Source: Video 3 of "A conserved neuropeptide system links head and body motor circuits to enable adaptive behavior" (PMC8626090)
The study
The authors examine how the neuropeptide NLP-12 and two receptors, CKR-1 and CKR-2, take part in the movement of the nematode Caenorhabditis elegans, on food and after removal from food. They compare wild-type animals with mutants and overexpressing strains.

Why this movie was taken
It is a wild-type example from the food-removal assay. A single well-fed one-day-old adult is moved, without bacteria, to an agar plate with no food and filmed in two windows, 0–5 min and 30–35 min after removal. This clip is from the later window, which the authors and the on-screen label call "dispersal". It is a single-panel view from a video camera with no fluorescent marker. In this assay the authors score changes in the direction of travel greater than 50°, made during forward movement or as a reversal followed by an omega turn. The caption calls it a 20-s video sped up 4×; whether 20 s is real or playback time is not clear. No clock or scale bar is visible in the first and last frames.

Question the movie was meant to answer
How does a wild-type worm move at this time after food removal, and does it change its direction of travel, and how?

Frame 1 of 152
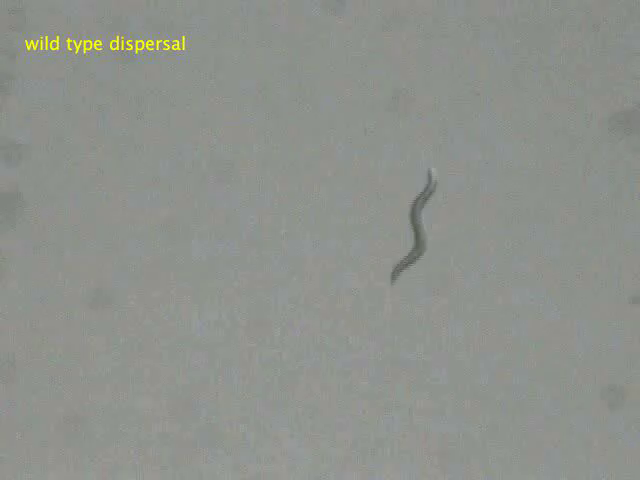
The subject is one adult *C. elegans* crawling on bare agar, its whole body acting as the readout of its motor circuits. Known from other work: excitatory cholinergic motor neurons contract body-wall muscle on one side while GABA neurons relax the opposite side, and stretch feedback passes each bend along the body. Head motor neurons, including the SMDs, set how deeply the head bends and so help steer. The stretch-sensitive interneuron DVA is the main source of NLP-12, which acts through CKR-1 and CKR-2 to adjust these circuits. Just after losing food, worms typically turn often and search locally; after tens of minutes they turn less and travel farther. This clip asks whether a wild-type animal in that later window keeps its course or reorients by more than 50°, and by which manoeuvre.

The worm now holds a shallow S-shaped posture, with alternating bends along an extended body and no deep coil or omega bend. This posture fits ordinary undulatory crawling, but one frame cannot separate forward movement, reversal and pause. The paler upper end is probably the head, since the pharyngeal region lacks the dark intestine; the direction of movement will test this. No neural or peptide activity is visible here.

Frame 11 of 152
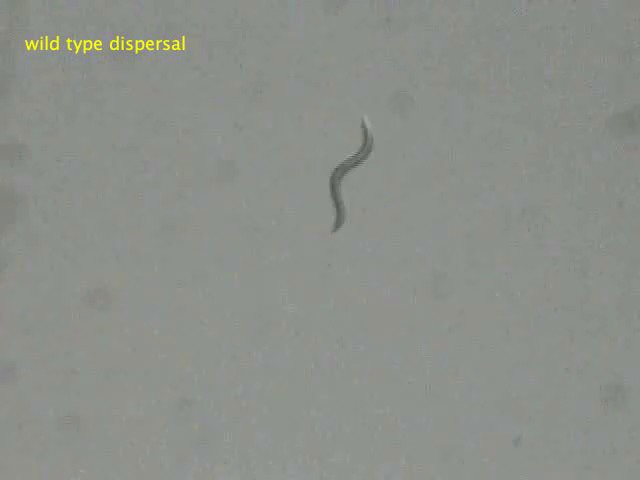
The worm is crawling forward in a sustained run and has not reoriented by more than 50°. The paler tip leads throughout, which supports calling it the head, and the animal advances by about 1.4 body lengths before its position in the view jumps. Its head swings from side to side while the trunk carries shallow, alternating bends, and these swings roughly cancel, so the course stays nearly straight. The run also quickens: bends move tailward by about 0.1–0.15 body length per frame near frames 4–6 and by about 0.3 at frames 8–10. Forward drive probably comes from the B-type cholinergic motor neurons passing each bend tailward, with balanced dorsal and ventral head bending keeping the worm from steering.

Just before the current frame the worm appears displaced sideways and backward by about 1.3 body lengths, with its orientation unchanged. That is too abrupt for crawling and most likely reflects the plate being recentred, so it should not be read as a reversal. There is no omega bend. This persistent run fits dispersal, though it is still a short sample and shows nothing directly about NLP-12 signalling.

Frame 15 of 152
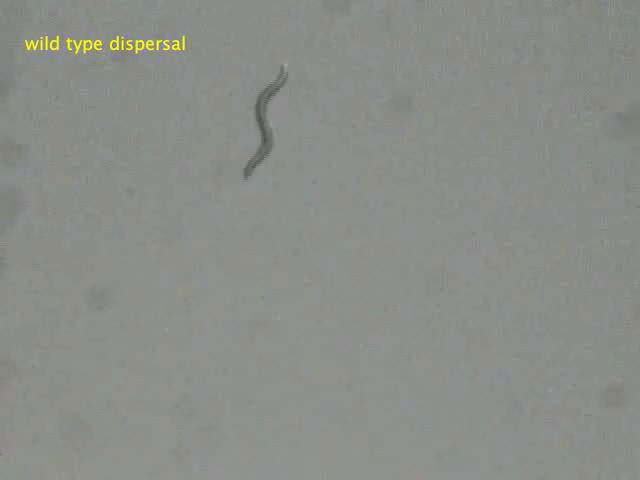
The worm continues its forward run, with the motor circuit passing bends from head to tail at a steady pace. From frame to frame each bend appears roughly a quarter of a body length closer to the tail, while the pale head leads the worm forward. Tailward waves push against the agar to give forward thrust, so this fits B-type motor neuron drive rather than the A-type drive known to power reversals.

The head bends to one side and then the other to a similar shallow depth, and the body axis ends within a few degrees of where it began. No turn over 50° and no omega bend occurs, so the worm is probably balancing its head bends rather than biasing them to steer.

Two displacements do not fit crawling: a large sideways jump at the start, shared by a mark on the agar and so probably plate movement, and a slight setback at the end. The bends still appear to run tailward during that setback, which argues against a reversal.

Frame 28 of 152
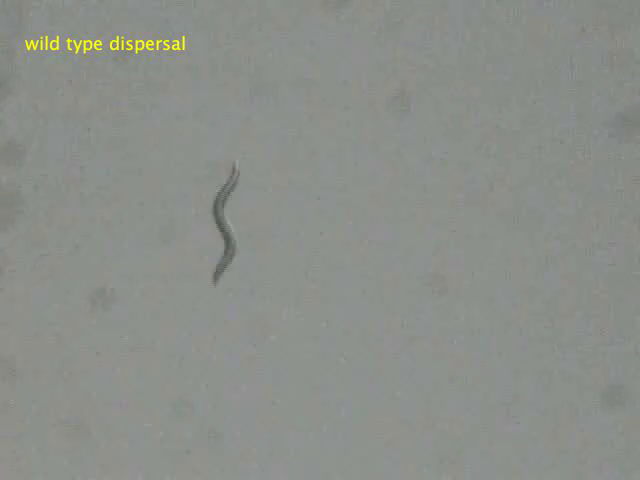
The worm continues its forward run, and this stretch shows how bending becomes travel. Between frames 19 and 26 the bends stay almost fixed in place while the body slides through them: a bend just behind the head is at the tail two or three frames later, and the animal has advanced about 1.3 body lengths. That near no-slip crawling is what tailward muscle waves produce when the agar groove resists sideways motion, and it strengthens the case for B-type motor neuron drive.

The head bends to each side to a modest depth, and the body axis stays within roughly 15° of its earlier heading. The head motor neurons are probably producing balanced swings, without a sustained steering bias or an omega turn.

The worm sits farther back by frame 19 and again at frame 28. Both setbacks include a sideways offset, and the worm does not retrace its own track, so plate recentring is more likely than reversal, although a very brief reversal near frames 15–19 cannot be excluded.

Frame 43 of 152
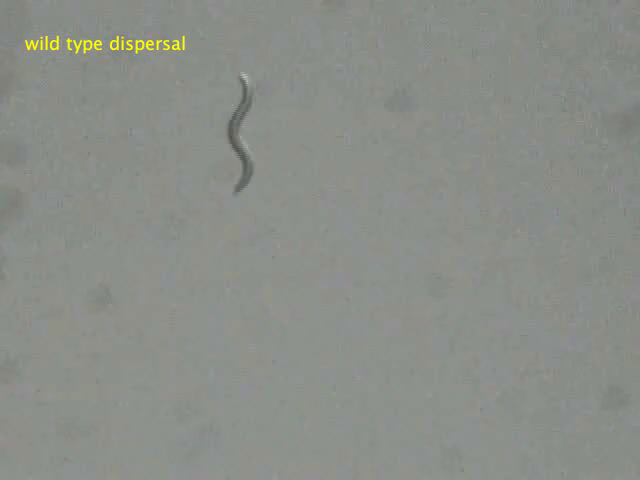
The worm keeps running forward without reorienting, so its forward circuit still prevails over the circuits that start reversals and sharp turns. In other work, AVB interneurons support forward B-type motor neuron output, while AVA drives backing; neither is visible here. Between frames 41 and 43 the midbody bends at about the spot the head tip had just left, as expected when the trunk follows the head's path with little slip.

The head alternates sides and the head-to-tail axis swings only about 10–12° either way, ending close to its earlier heading. In other work, dopamine promotes NLP-12 release from DVA during local search, NLP-12 deepens bending, and bend depth in wild-type worms is about a fifth lower 30 min off food than just after removal (PMC4148232). These shallow bends would fit weaker signalling at this later stage, but that is a guess.

The run is briefly interrupted at frames 36–38: the bends stay almost where they are along the body while the worm is carried backward and sideways in view. It may have paused as the plate was recentred, although unevenly spaced frames would look the same. The bends never move headward, so this is not a reversal, and the tailward wave resumes by frame 39.

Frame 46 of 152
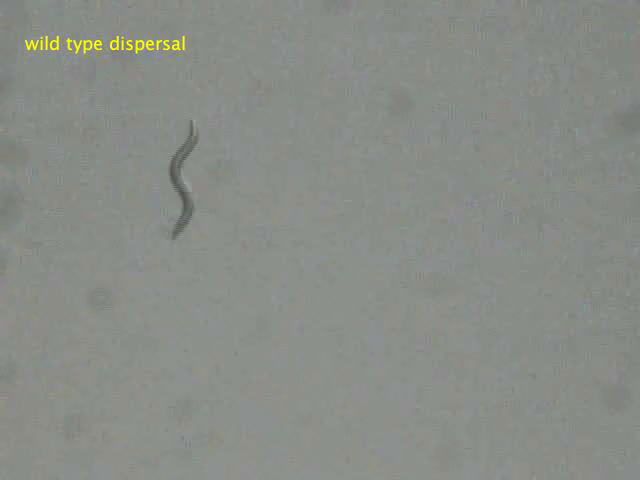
The worm's forward circuit is still carrying the run, and a full undulation cycle is now visible. The head swings to one side and then the other, and by frame 46 the body has nearly regained its frame 43 posture. Each bend ends farther back along the body, and the axis tilts only about 10° to either side, with no omega turn.

If the 152 frames span the whole 20-s clip, a cycle of slightly over three frames means about 0.5 Hz with 20 s as playback time, but about 2 Hz with 20 s as real time. Wild-type crawling on agar is known to be nearer 0.5 Hz, so this interval probably covers about 1.5 s of real time.

The worm's setback to the rear and side in frames 45–46 is again probably plate recentring: its bends shift together while still passing tailward, the opposite of the headward waves expected in a reversal. The fixed blurred spots are probably in the optics, so they do not track the agar.

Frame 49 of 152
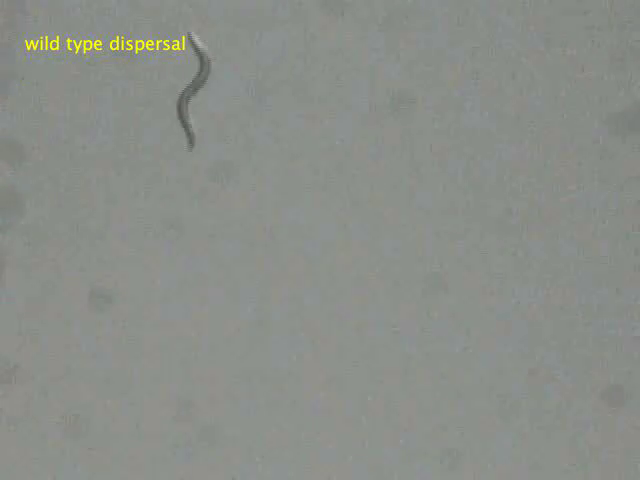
The worm's forward run continues unbroken, and no sideways or backward jump complicates this stretch. It advances about three-quarters of a body length with the head leading. One bend starts just behind the head, then stays at almost the same spot on the plate in frames 46–48 while the midbody slides through it. That again shows tailward muscle waves gaining traction with little slip, probably under B-type motor neuron drive.

The head reaches farther to one side in frame 48, then swings back, and the course drifts only about 4°. The swing was therefore probably part of the locomotor rhythm rather than a steering command, and no omega turn follows.

The rhythm quickens: about one and a third undulations fit into these three frame steps, against just under one in the three before, so forward drive may have risen for a moment. With 20 s as playback time, the speed is near half a body length per second, already brisk; with 20 s as real time it would be implausibly fast.

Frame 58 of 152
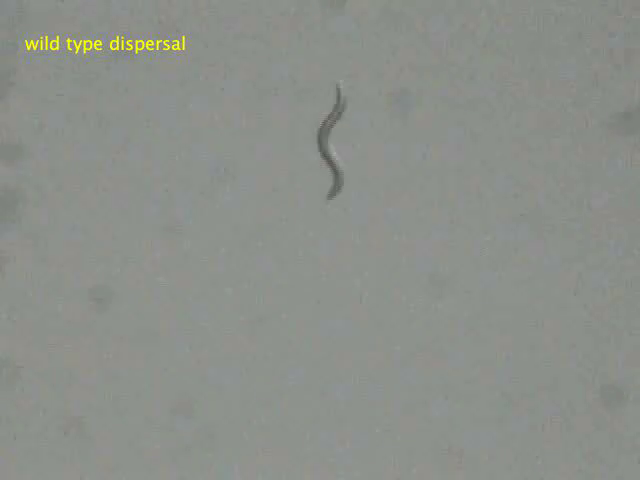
The worm is still on its forward run, and each bend it starts at the head is carried intact to the tail. Between frames 52 and 53 two bends stay almost fixed on the plate while the animal moves ahead by about a fifth of a body length, and each ends that much nearer the tail. Successive bends to the same side are about 0.6 body length apart, close to values known for agar crawling. In other work, B-type motor neurons sense the bend in front and copy it, which helps coordinate the wave along the body.

The axis tilts up to about 17° and ends within about 5° of where it began, with no omega turn, so these tilts look rhythmic rather than steering.

The sideways and backward jumps at frames 50–52 and 56–58 are probably recentring. Between frames 50 and 51 the bends barely move along the body while the animal is carried backward, so it may have paused as the plate moved, unless those two frames are unusually close in time. In the other steps each bend moves tailward, by about 0.15–0.3 body length, so the small net advance in frames 55–57 comes from plate movement rather than backing.

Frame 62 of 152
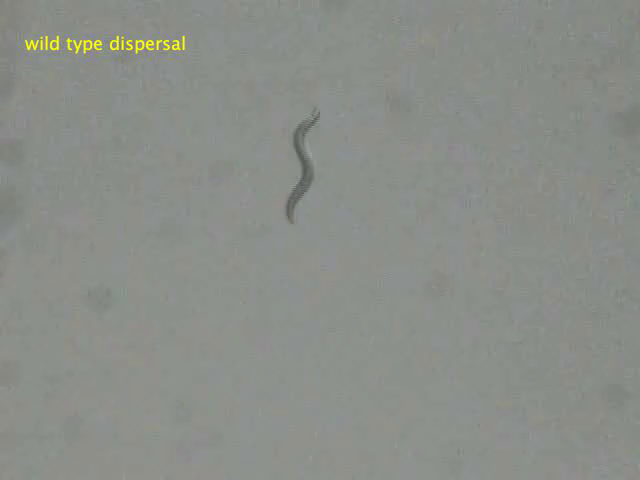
The worm's motor circuit is still running the forward rhythm, though the animal barely advances in view. From frame to frame each bend sits about a quarter of a body length nearer the tail: one just behind the head in frame 59 is past midbody by frame 61 and near the tail by 62. Waves gripping the agar this way should carry it forward, so the lost advance and sideways drift probably come from the plate being moved to follow it. Heavy slip would also stall it, but would not explain the early rearward jump. With so few samples per cycle, wave direction is inferred, so a brief reversal is unlikely but not excluded.

One cycle takes about two and a third frames, a quick rhythm for this run, perhaps from modestly stronger forward drive. Bends stay shallow, and the axis tilts at most about 17° and alternates. No turn over 50° or omega bend occurs, consistent with the low turning known for dispersal.

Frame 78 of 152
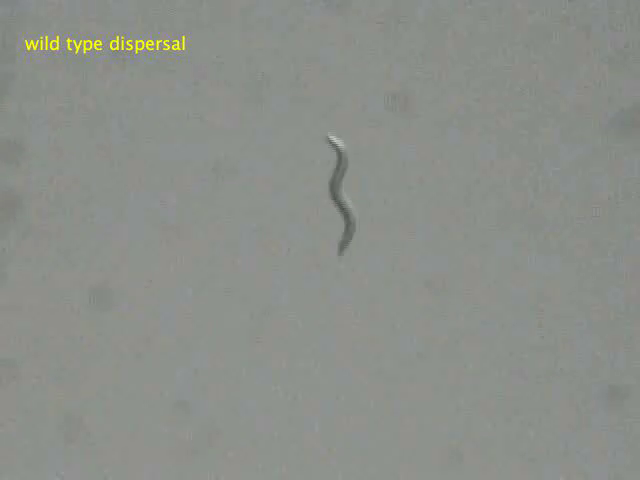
The worm keeps its forward orientation but veers gently, which is within what a dispersing animal does without a scored turn. Its head-to-tail axis rotates by about 30–35° between frames 65 and 73, then comes partly back. Averaged over whole undulations, the course changes by about 20°, most of it between frames 65 and 70, so this is a real change and not only the undulation. Head motor neurons may be briefly biasing bends to one side, a gradual steering known from other work that needs no reversal. The midbody bend at frame 67 is the deepest here, yet no omega bend follows.

Postures three frames apart nearly repeat at 70–73 and 75–78, so the faster cadence suggested at frame 62 was not sustained. The bends move tailward in every step, usually by about a fifth of a body length, so the setbacks at 65–71 and 77–78 are probably recentring rather than backing. The wave slows at 76–78, either from a brief drop in forward drive or from uneven frame timing.

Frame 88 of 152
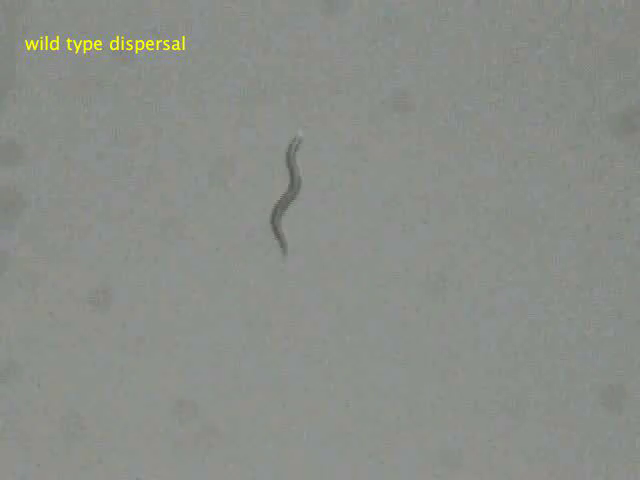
The worm is still running forward but steers gradually, bending around a shallow curve rather than making a scored turn. Frames 80 and 85 lie two full undulations apart at the same phase, each with a bend to the same side just behind the head, and between them the head-to-tail axis rotates by roughly 20–25°. The turn is toward the side to which the head reaches strongly in frames 83 and 85, and it undoes most of the veer seen at 65–73. The head motor neurons, perhaps including the SMDs, are probably making one half of the swing slightly stronger, so the trunk follows the head onto a new line. The change is below 50°, with no omega bend.

From frame 80 to 85 the animal advances just over a body length while successive bends stay nearly fixed on the plate and the body slides through them. Forward traction therefore persists during steering, with no sign of a reversal. The setbacks at 78–80 and 85–88 are probably recentring, because the bends still move tailward in each step. They move only slightly at 86–87, perhaps a brief slowing while the plate was shifted.

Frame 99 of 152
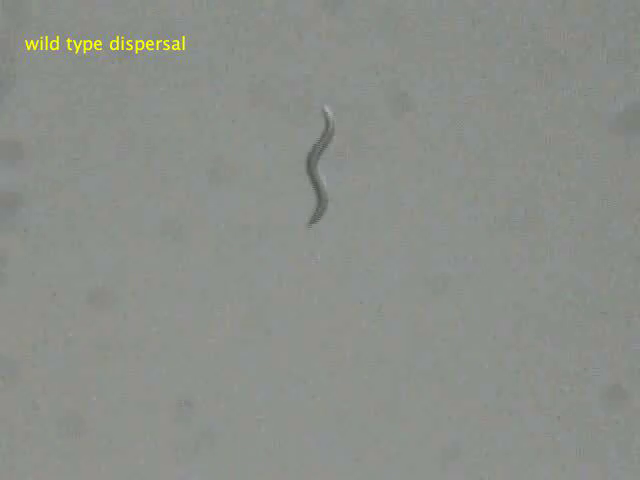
The worm's gentle curve has not continued: its forward circuit is again driving a nearly straight run. The visible head-to-tail axis stays within about 10° of its mean and ends almost where it was at frame 88. Any bias in head bending was probably brief.

From frame 88 to 95 the tail advances steadily, about 1.5 body lengths in all, with no pause or backing evident in the sampled frames. Between frames 92 and 93 the bends stay nearly fixed on the plate as the body slides forward, so tailward waves still give good traction. At frame 92 the head hooks sharply to one side, yet the trunk barely changes heading. This was probably one strong head swing, cancelled by the next, rather than the start of an omega turn.

The head is out of view at frame 95. By frame 97 the animal lies over 1.5 body lengths back and to one side, far too fast for crawling, so the plate was probably recentred; a very brief reversal there cannot be excluded.

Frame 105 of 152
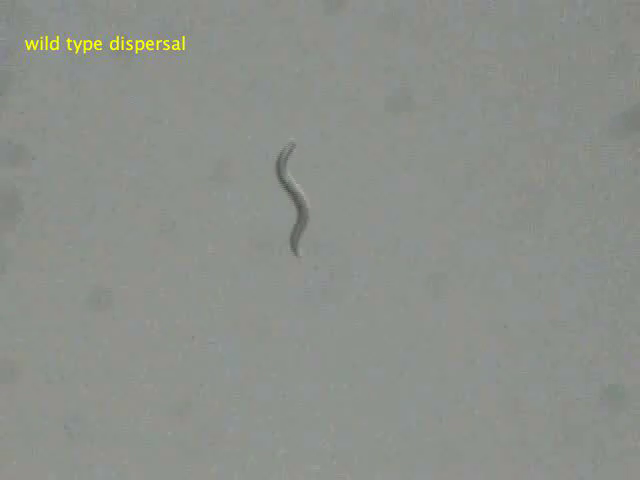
The worm's forward circuit drives most of this interval, but the last step may be the start of a brief reversal. Through frames 99–102 the animal advances about 0.6 body length, and one bend stays almost fixed on the plate in frames 99–101 as the trunk slides through it. The head hooks sharply to one side at frame 102, yet the axis stays within about 12° of its average direction, so this was probably one strong head swing. The setback at 102–104 again looks like recentring, because bends still pass tailward by about a quarter body length per frame.

Frames 104–105 differ: the body slips back by about 0.15 body length, the bends barely move on the plate, and they lie closer to the head. That is expected if A-type motor neurons, known to power backing, briefly take over. Alternatively, the wave ran tailward about half a body length while the plate was moved. One step cannot decide this. No omega bend or turn over 50° has occurred.

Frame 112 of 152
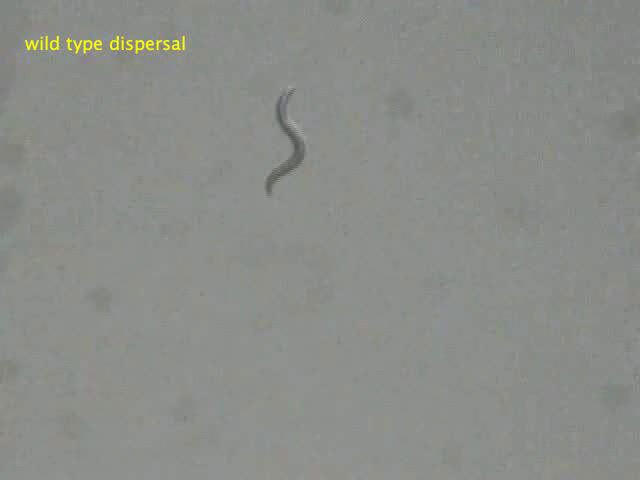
The worm very probably makes a brief reversal, then returns to forward crawling on nearly the same course, with slower and deeper bends. Between frames 105 and 106 the main bends stay almost fixed on the plate while the body slips rearward through them: the head draws in, and the tail sweeps aside into a new bend. A second backward step strengthens the tentative reversal reading at frame 105, with about 0.3 body length covered in all. AVA and the A-type motor neurons probably gain control for a moment before AVB and the B-type neurons regain it.

Forward waves are back by frame 107, when the head bends almost perpendicular to the trunk but never folds toward the tail. That deep bend then travels tailward as the body slides forward about 0.4 body length in frames 109–112. Bends along the body are about one and a half times as deep as before the reversal, and one undulation takes about five frames instead of about two and a half. The head motor neurons were probably driving a stronger swing as forward movement restarted. The axis ends about 15° from its start, within the rhythmic swing, so there is no omega turn or turn over 50°. In other work, short reversals likewise tend to reorient worms little. The small shifts in position at 106–109 are probably plate movement.

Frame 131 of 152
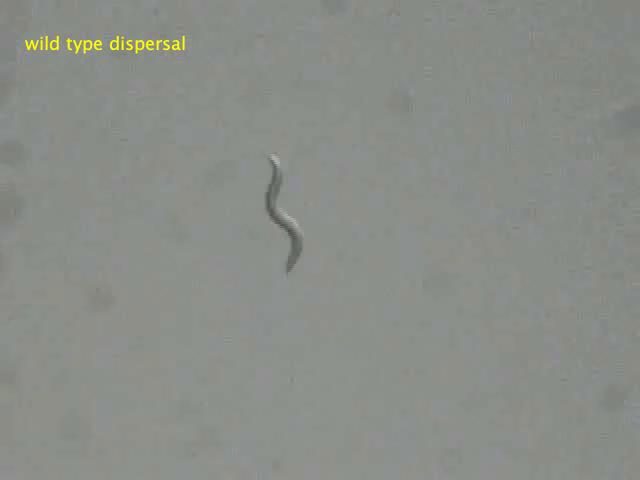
The worm runs forward again after its brief reversal and makes its largest veer, but still no scored turn. Its direction of travel swings by about 30° between frames 112 and 124, then comes back by about 12° by frame 131. The head hooks strongly to the same side at frames 115, 121 and 124, the side toward which the course bends.

At frame 121 the head hooks almost perpendicular to the trunk, and one frame later that deep bend lies behind the head, which already points forward again; it then passes down the body. Head motor neurons, perhaps including the SMDs, probably exaggerate one half of the swing on several successive cycles, and the opposite half limits the turn. By 131 the bends are shallow again. In other work, reorientations without an omega turn arise from large head swings with deep body bends, and NLP-12 promotes these during local search (PMC4148232); this veer may be a weaker form of that behaviour, though nothing here shows the peptide's part.

The worm drifts rearward in view after 115, but its bends move tailward in every step, mostly by 0.2–0.3 body length. The drift is therefore probably recentring, not backing. They move little at 113–114, perhaps a short pause or uneven frame timing. No omega bend appears.

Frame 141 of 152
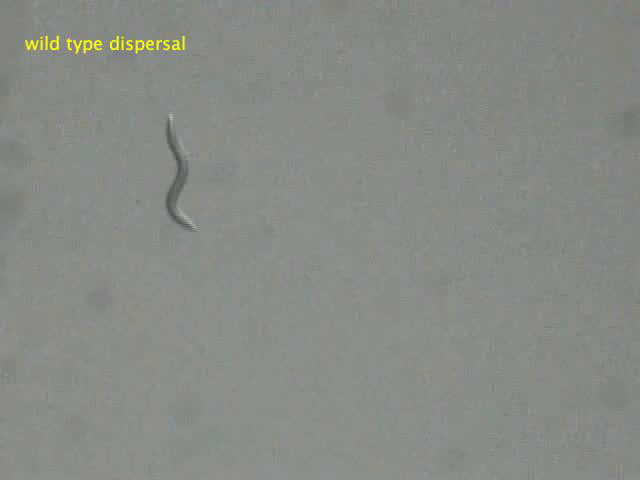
The worm is still running forward, and its gentle veer has eased back: the direction of travel returns by roughly 10° and then holds. From frame 138 to 141 it advances about 0.7 body length without a jump: one bend stays almost fixed on the plate through frame 139, and the bend that next forms behind the head lies about where the head tip was in frame 138. The trunk is therefore again following the head's path with little slip, as expected of tailward waves driven by B-type motor neurons.

The head reaches well to one side in frame 138 but swings the other way in 139, so head motor neurons probably balanced this deep swing rather than starting an omega turn. Frames 131 and 134 share nearly the same posture with axes only about 5° apart, and 138 and 141 are similarly close, arguing against continued steering. This near-repetition also supports a cycle of about three frames.

Between frames 134 and 138 the worm shifts rearward and sideways, probably from recentring, because its bends still move tailward by about a quarter of a body length in each step. No turn over 50° is visible.

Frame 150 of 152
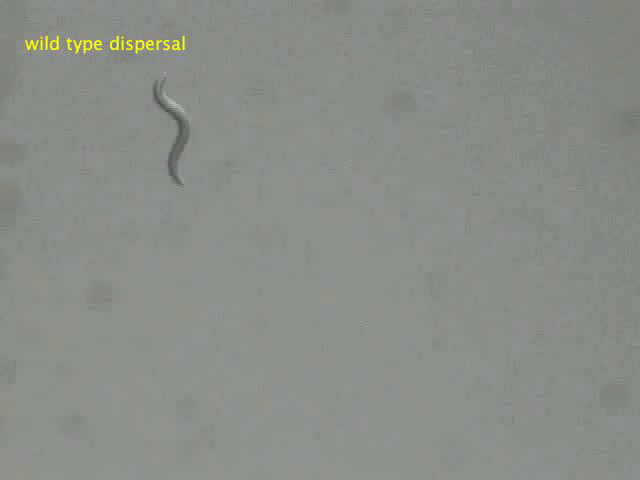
The worm is still running forward, and another strong head swing does not become a turn. In frame 149 its head bends sharply to one side, but by frame 150 it has swung back, and the foremost bend lies about where the head tip had been. The trunk bends stay almost fixed on the plate as the body advances about 0.2 body length, so B-type motor neurons are probably still driving tailward waves and the head motor neurons balancing the swing.

Similar postures in frames 144 and 150 have axes within a few degrees, so the course has not changed. The setbacks at frames 143–148 include sideways shifts while bends still pass tailward, which favours recentring. The wave slows between frames 148 and 149, to about 0.1 body length, as the head makes its deep swing.

So far the worm has veered gently and probably backed once, without an omega bend or evident turn over 50°. That fits dispersal, but one wild-type animal cannot show whether NLP-12 or its receptors cause it.

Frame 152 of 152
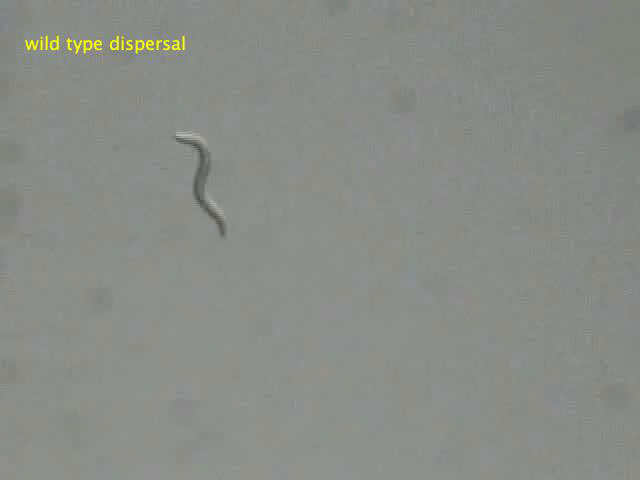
The worm ends the clip still crawling forward, with its head swinging sharply to one side again. Between frames 150 and 151 each bend passes a little over a quarter of a body length tailward. In the last step the bends move tailward by about 0.15 body length while the head extends to nearly perpendicular, so the wave still runs in the forward direction but more slowly. B-type motor neurons probably still dominate, with a brief slowing during the deep head swing or uneven frame timing as possible causes.

The whole body also shifts rearward in both steps, and sideways in opposite directions, which favours recentring over reversal.

The head-to-tail axis tilts about 15° in the last step, mostly from the head swing. Earlier swings like this were usually cancelled, but the clip stops before showing whether this one becomes a turn. No omega bend or completed turn over 50° is visible.

